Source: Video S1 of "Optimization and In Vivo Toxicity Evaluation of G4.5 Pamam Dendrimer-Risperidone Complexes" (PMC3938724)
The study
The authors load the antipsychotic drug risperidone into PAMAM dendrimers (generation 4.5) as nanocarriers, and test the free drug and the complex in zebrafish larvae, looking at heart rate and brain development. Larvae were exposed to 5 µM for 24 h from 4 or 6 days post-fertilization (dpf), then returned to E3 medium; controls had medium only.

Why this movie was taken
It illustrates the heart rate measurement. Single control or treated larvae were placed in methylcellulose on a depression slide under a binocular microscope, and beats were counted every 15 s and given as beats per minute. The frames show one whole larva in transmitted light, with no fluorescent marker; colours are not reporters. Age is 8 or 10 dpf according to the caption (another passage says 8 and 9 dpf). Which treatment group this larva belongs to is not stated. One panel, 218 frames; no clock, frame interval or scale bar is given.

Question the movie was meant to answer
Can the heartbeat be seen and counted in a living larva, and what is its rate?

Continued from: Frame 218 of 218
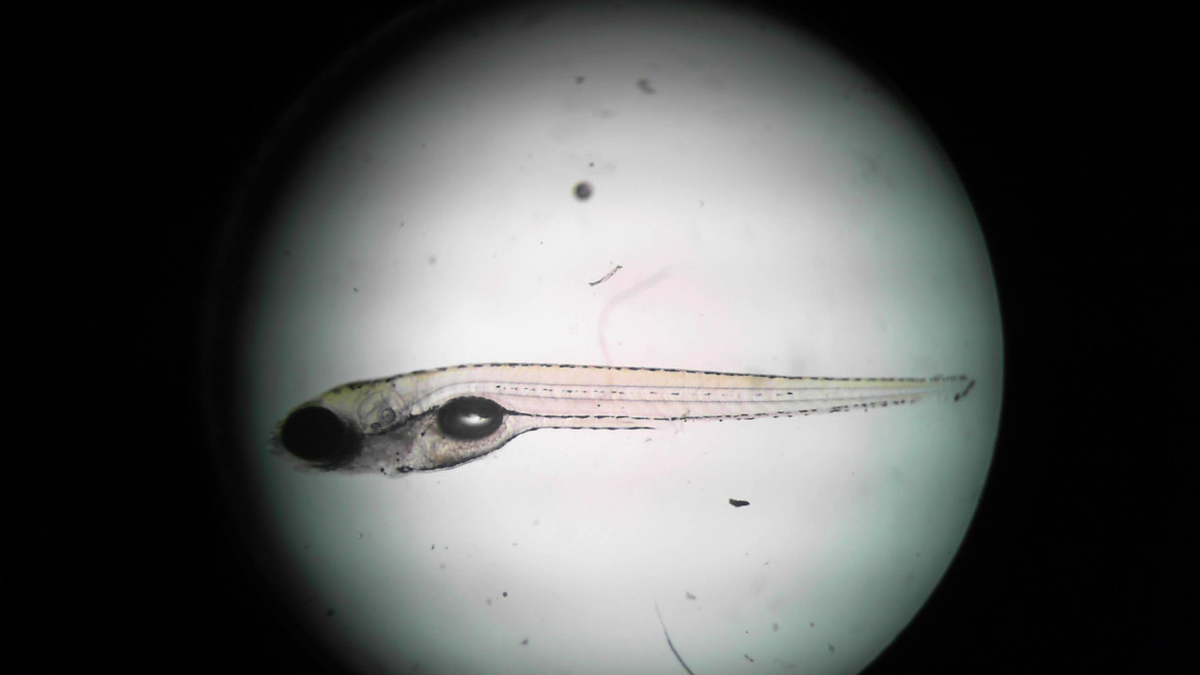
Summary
The larva's heart beats steadily throughout. The zebrafish heart generates its own rhythm: pacemaker cells excite the atrium, then the ventricle, which pumps blood to the gills, while autonomic nerves adjust the rate. Here a blood-tinted upper rear region, probably the atrium, fills and pales every 4.6 frames; the region below it, probably the ventricle, fills as the atrium empties. A third patch further forward, probably the outflow bulb, fills about a quarter of a beat after the ventricle, so blood passes in the expected order. Frames 1 to 4 already show an atrium full, pale and refilling. The body is mostly at rest but not motionless: eight times, peaking near frames 25, 52, 79, 105, 129, 152, 174 and 201, head and tail rise slightly toward the back while the trunk sinks toward the belly, then relax slowly. Swim bladder, melanophore spread and heart outline show no clear lasting change, and no gross swelling surrounds the heart.

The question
Yes, the heartbeat can be seen and counted, though it is small and faint at this magnification. There are about 47 beats from frame 1 to frame 218, with a local spacing of 4.5 to 4.7 frames. The rhythm is confined to the heart and differs from the lighting flicker, which has a period of about three frames. Atrium and ventricle alternate one to one, with no sign of the 2:1 block that hERG blockers cause in larvae in other work (PMC7844309). A rate per minute needs the missing frame interval: 10 frames per second would give about 130, and 15 about 195, against 188 in control larvae elsewhere (PMC11413934). With the treatment unstated, the movie cannot show whether free drug or complex changed heart rate.

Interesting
First, the body bows every 22 to 27 frames, about once in five or six beats. Each bow bends the body into the same shape, with still points near the ear and in the mid-tail, and reaches only about 0.3% of body length. Stage drift would move all parts together, so I am fairly confident that it is a weak muscle contraction. Its purpose is a guess: a blocked swim attempt seen mostly end-on, or a righting effort. In other work, roll-tilted larvae right themselves with a slight, sideways bend near the swim bladder (PMC10006170). Filming from above and the side together, with and without a paralysing agent, would separate these.

Second, the heart shows no pause during the bows, so such weak muscle activity does not visibly trigger a strong vagal slowing. The coarse sampling of four to five frames per beat would hide small changes; a faster camera would test this.

Third, the larva has no obvious yolk bulge, so its yolk reserves are probably largely spent. Its feeding state could then influence heart rate and activity independently of drug. I am fairly sure of the first point, but the effect is a guess. Fed and unfed controls would test it.

